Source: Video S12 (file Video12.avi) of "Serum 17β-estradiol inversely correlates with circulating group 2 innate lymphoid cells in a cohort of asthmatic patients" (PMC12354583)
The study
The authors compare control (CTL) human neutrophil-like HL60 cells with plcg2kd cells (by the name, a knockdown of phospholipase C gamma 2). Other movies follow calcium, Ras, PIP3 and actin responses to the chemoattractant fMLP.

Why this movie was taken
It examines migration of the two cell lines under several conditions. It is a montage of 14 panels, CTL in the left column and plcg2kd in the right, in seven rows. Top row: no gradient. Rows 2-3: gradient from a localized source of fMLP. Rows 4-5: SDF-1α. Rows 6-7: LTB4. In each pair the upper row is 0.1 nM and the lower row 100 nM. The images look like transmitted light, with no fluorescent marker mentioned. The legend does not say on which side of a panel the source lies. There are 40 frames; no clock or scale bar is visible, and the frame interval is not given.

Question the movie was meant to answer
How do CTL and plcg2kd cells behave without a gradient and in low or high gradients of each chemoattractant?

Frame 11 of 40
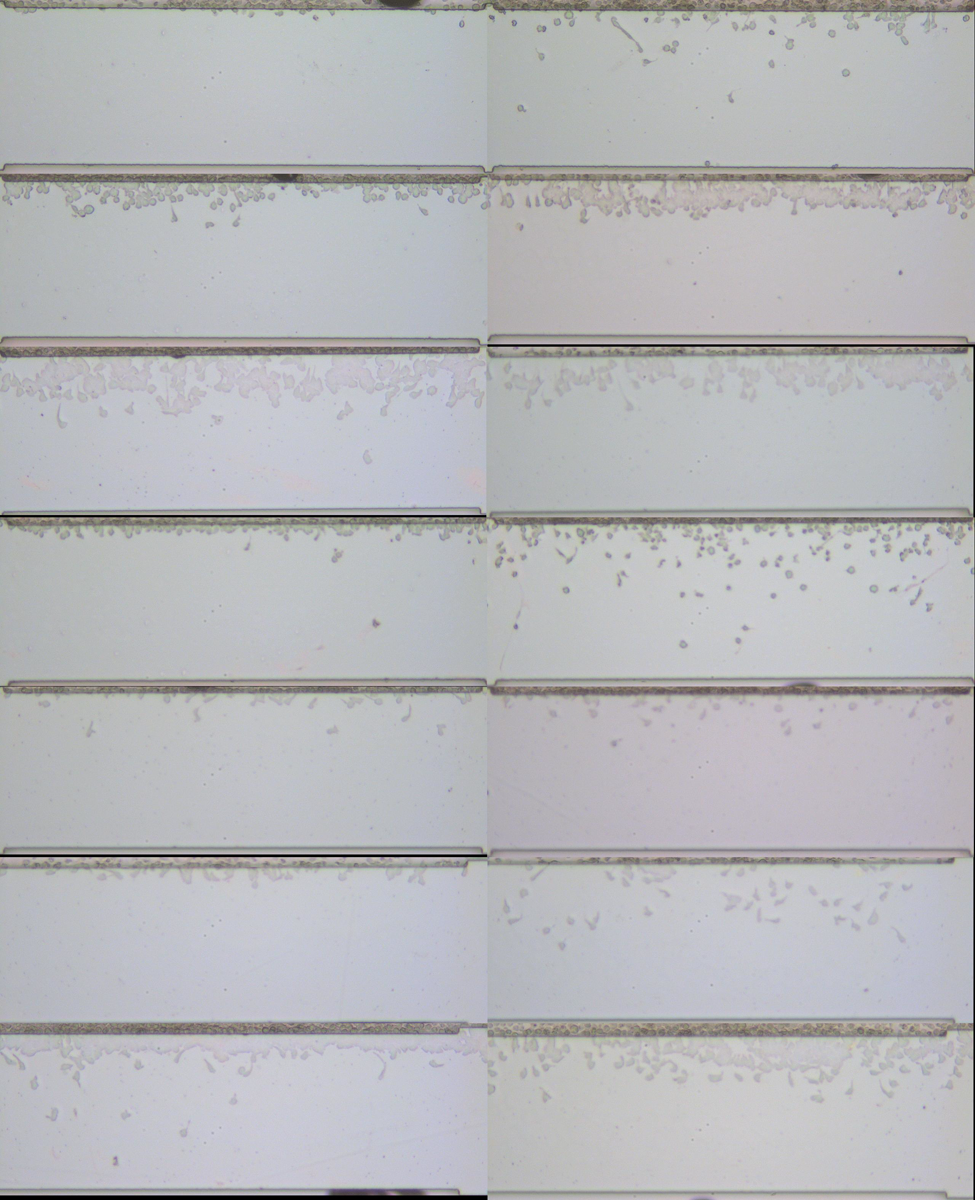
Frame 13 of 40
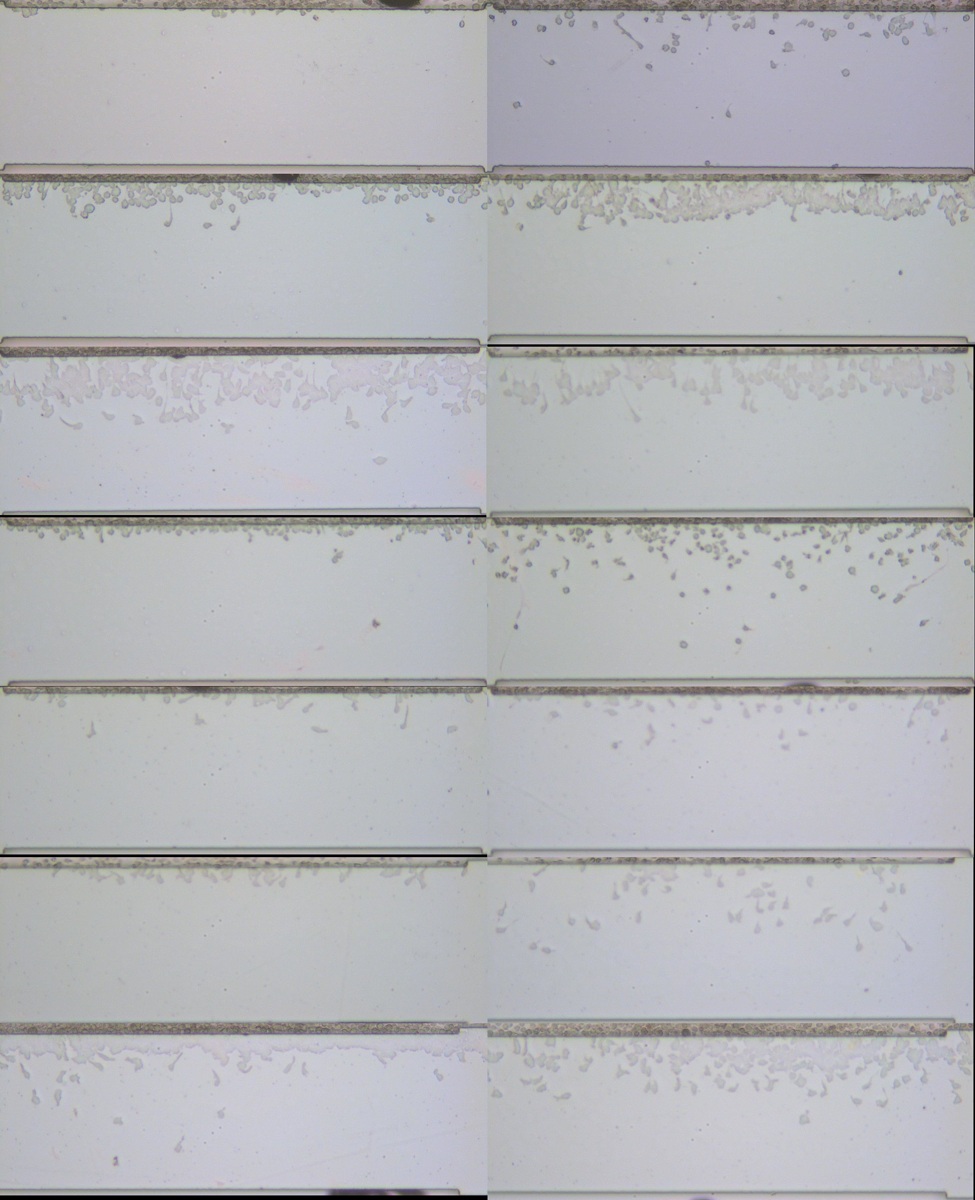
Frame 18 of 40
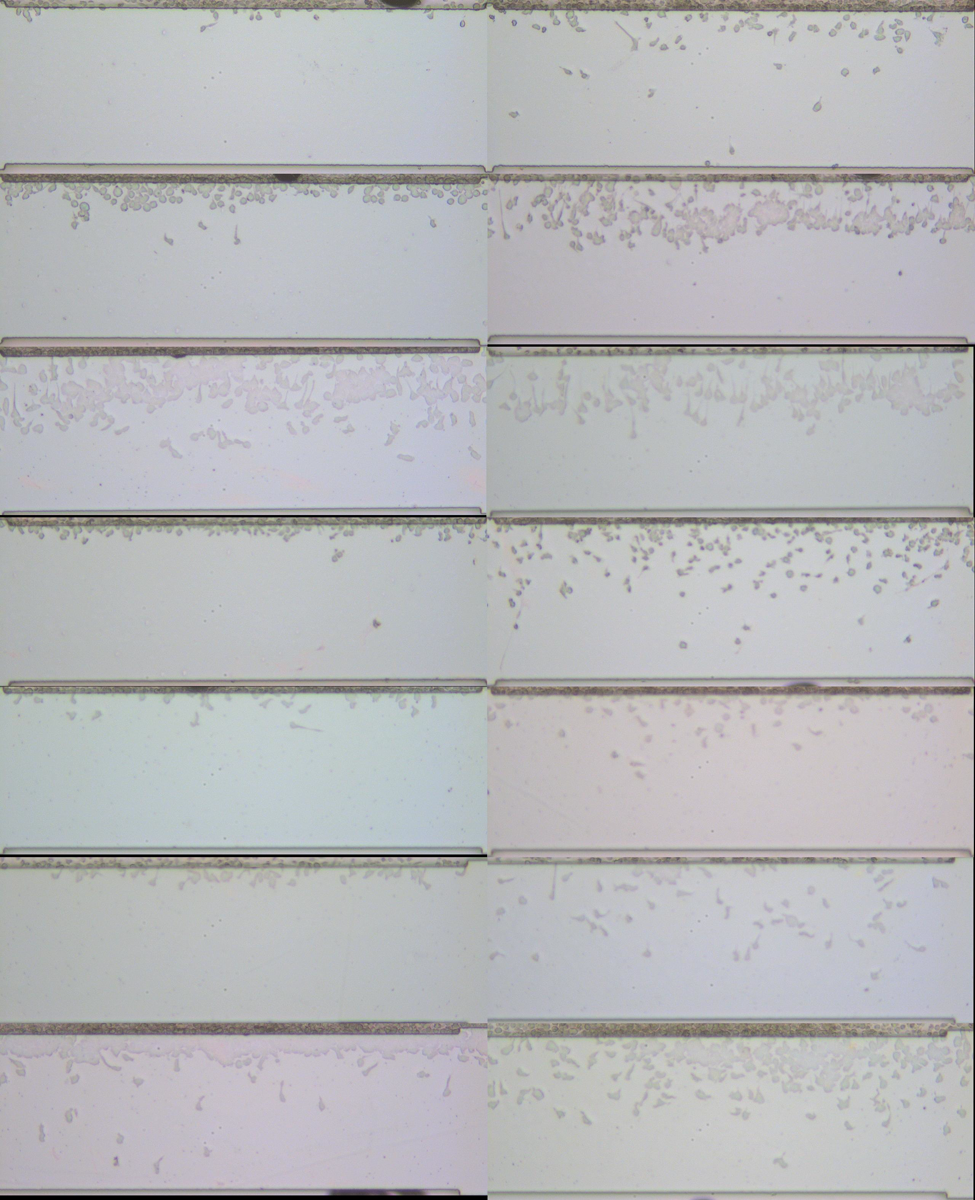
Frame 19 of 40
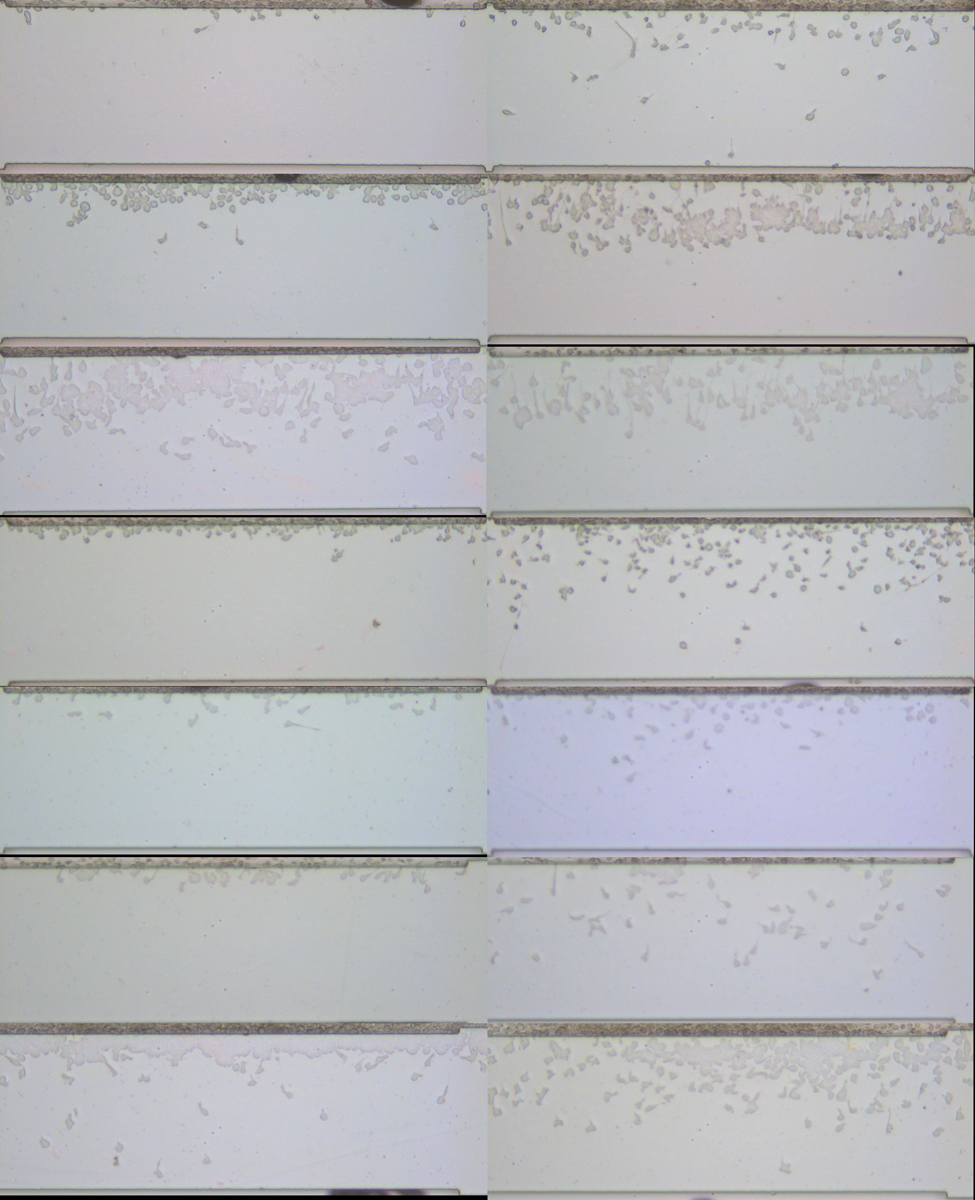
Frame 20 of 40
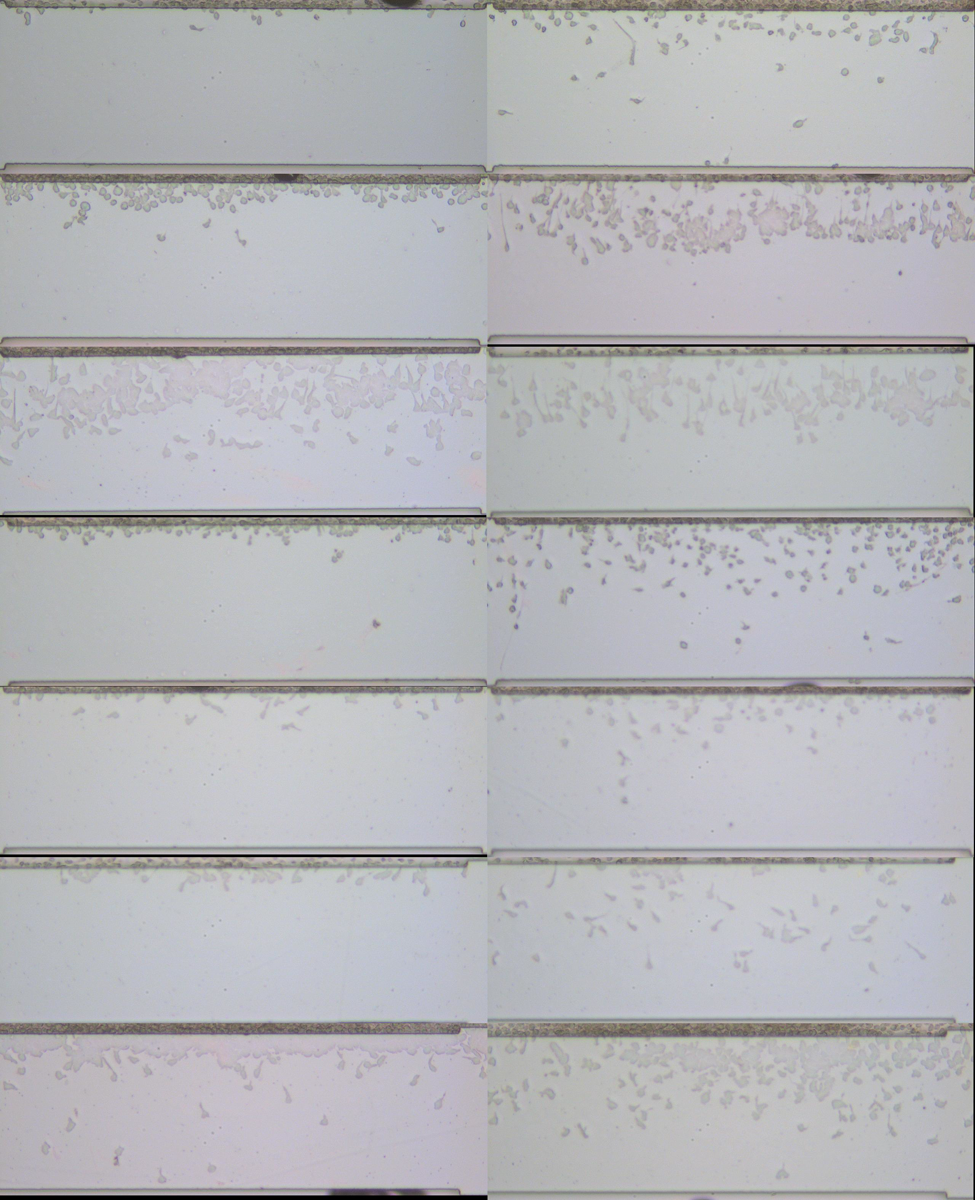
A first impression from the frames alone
In weak fMLP, PLCγ2-deficient cells detach as one travelling sheet, then switch to dispersed single-cell crawling. The frames show a spread, nearly continuous strip forming by frames 11-15. It leaves the band as a unit with thinner floor behind it (about frames 18-25), then breaks into rafts, chains and singles that fill the floor (frames 26-40). CTL cells at this dose stay mostly rounded at the band. Basal wandering does not easily explain a coherent strip, because plcg2kd cells without a gradient scatter individually. Neutrophils are known to relay attraction through LTB4, and cells that degrade their attractant can steepen a gradient locally and travel as a band. I infer that PLCγ2 loss may lower the threshold for a relayed or self-generated wave, whose end would release the cells. Higher local density and simple adhesion are alternatives.

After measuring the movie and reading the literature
Weak-fMLP cells advance as band, stragglers stall
In one recorded well, neutrophil-like cells with reduced PLCγ2 crossed toward very weak fMLP as a dense band of separately steering cells while most cells far behind it sat still; a similar band formed toward strong fMLP, where far fewer cells were left sitting.

Not available here, and needed for any claim about cause: replicate wells, matched loading, PLCγ2 rescue, an LTB4 blocker, and fMLP measured or replaced by a non-degradable agonist. The source figure for this experiment could not be opened.

What is seen, in one well, is a band. PLCγ2-deficient cells in 0.1 nM fMLP move their front from 32 to 110 px between frames 11 and 31 while coverage by the ledge falls from 0.92 to 0.40, and a rear edge exists from about frame 20. Still debris rules out flow.

Three parts of the first description fail. Cells share a direction but not local motion: velocity deviations are essentially uncorrelated by 40-60 px, so this is not one sheet. There is no switch to crawling singly: front cells stay directed, while the stationary fraction rises from 0.06 at the front to 0.74 at 70-110 px behind. Of 29 late wake tracks, 21 were parked and 8 had clearly run first; the tracker favours still cells. And weak fMLP is not special: a detached band appears in 2 of 2 knockdown fMLP panels, against 0 of 3 other panels measured. Control cells at 100 nM form a similar strip without the rear edge.

The best explanation is ordinary: hypersensitive cells leave the ledge nearly together. Directed migration at 0.1 nM is the true source paper's own result (PMC12354650); synchrony is inferred. Density alone fails, because controls at 0.1 nM start denser and stay. The still wake may be arrest, known for HL-60 cells in fMLP (PMC7804120).

A self-generated gradient, as in Dictyostelium (PMC4794234), remains possible but several measurements speak against it. Wake cells that move still head to the source (cos 0.64). Distance behind the front predicts stillness only marginally at 0.1 nM and not at 100 nM. Stop hazard does not rise steadily (5-23%). Control cells at 100 nM are least directed at the front. At 100 nM, no knockdown track was shown to run and then park (0 of 9).

LTB4 relay is unlikely but not excluded: the knockdown in 100 nM LTB4 has no rear edge, yet the 0.1 nM LTB4 kymograph shows a sparse mid-floor cluster that was not measured. What is new is modest: a band with a rear edge and a mostly still wake, in a known hypersensitive line.

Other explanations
1) Self-generated fMLP gradient added to the imposed one, about 15% as a material contributor. For: dense directed front; stationary fraction at 0.1 nM tracks distance behind the front (logit 0.50 [0.05-1.21]) rather than time (-0.07 [-0.34 to 0.14]); bands in both kd fMLP panels. Against: moving wake cells keep cos 0.64, so guidance is not shown to vanish; the distance effect is marginal, and absent at 100 nM (-0.26 [-0.95 to 0.98]); CTL 100 nM is reversed (cos 0.03 at the front, 0.74 at 70-110 px behind; distance -0.37 [-0.66 to -0.04]); distance also runs the other way in kd LTB4 100 nM (-1.00 [-1.53 to -0.52]) and kd SDF 0.1 nM (-0.77 [-1.17 to -0.44]), which supports fMLP dependence but no general rule. fMLP was not measured.
2) Arrest or adhesion of a subset, about 60% as the reason for the still wake (compatible with the main explanation). For: long tails and fixed round cells; 18.5% of DMSO-differentiated HL-60 cells arrest in fMLP (PMC7804120); moving wake cells stay directed. Against: does not alone require dependence on distance behind the front.
3) LTB4 relay, about 7%. Against: short-range velocity correlation; kd LTB4 100 nM has no half-maximum rear; kd calcium responses are reduced while 5-lipoxygenase needs calcium (PMC11201259, abstract only). For, or at least unexcluded: kd LTB4 0.1 nM shows a sparse mid-floor cluster in the kymograph whose rear was not measured; no blocker was used.
4) Density or loading as sole cause, about 10%. Against: CTL 0.1 nM starts denser and stays. For: loading is uncontrolled, one well each.
5) Flow, drift, repeated frames, <2%: debris stays still (28 of 28 and 50 of 50 steps, frames 6-15); no repeated frames.

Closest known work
Nearest: PMC12354650 (opened, passages), the true source. Same: directed migration of plcg2kd cells at 0.1 nM. Left as new: the band with a rear edge and the mostly still wake, in one well. 
PMC4794234 (opened, passages): Dictyostelium in folate; dense directed front, undirected cells behind, attractant measured. Differs: here moving wake cells stay directed and most stop; attractant not measured. 
PMC7804120 (opened, passages): differentiated HL-60 arrest in fMLP (18.5%). Same arrest; no PLCγ2 loss, single-cell channels. 
PMC9630474 (opened, passages): CAPRI-knockdown cells chemotax better at low dose, are flatter and more adhesive at high stimulation; no band in the passages read. 
PMC7066204 (opened, passages): theory of self-generated gradients. PMC4917115 (opened): no match for degradation terms. 
Abstract only: PMC13061319 (macrophages deplete C5a), PMC11201259 (calcium and 5-lipoxygenase).

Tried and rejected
Coherent sheet: rejected by velocity correlation. Switch to dispersed crawling: rejected by tracks. Specific to weak dose: rejected by the 100 nM panels. Loss of direction in the wake: suggested by flow order, then undercut by the cosine of moving cells. First tracker with an adaptive threshold lost cells late (85→5 detections) and was replaced. Tracking inside packed strips is incomplete and long tracks favour still cells. Not run: rear edge in the remaining 9 panels (including kd LTB4 0.1 nM and CTL LTB4 100 nM, whose kymographs show band-like features), cell counts leaving the ledge, and matched-density comparison.

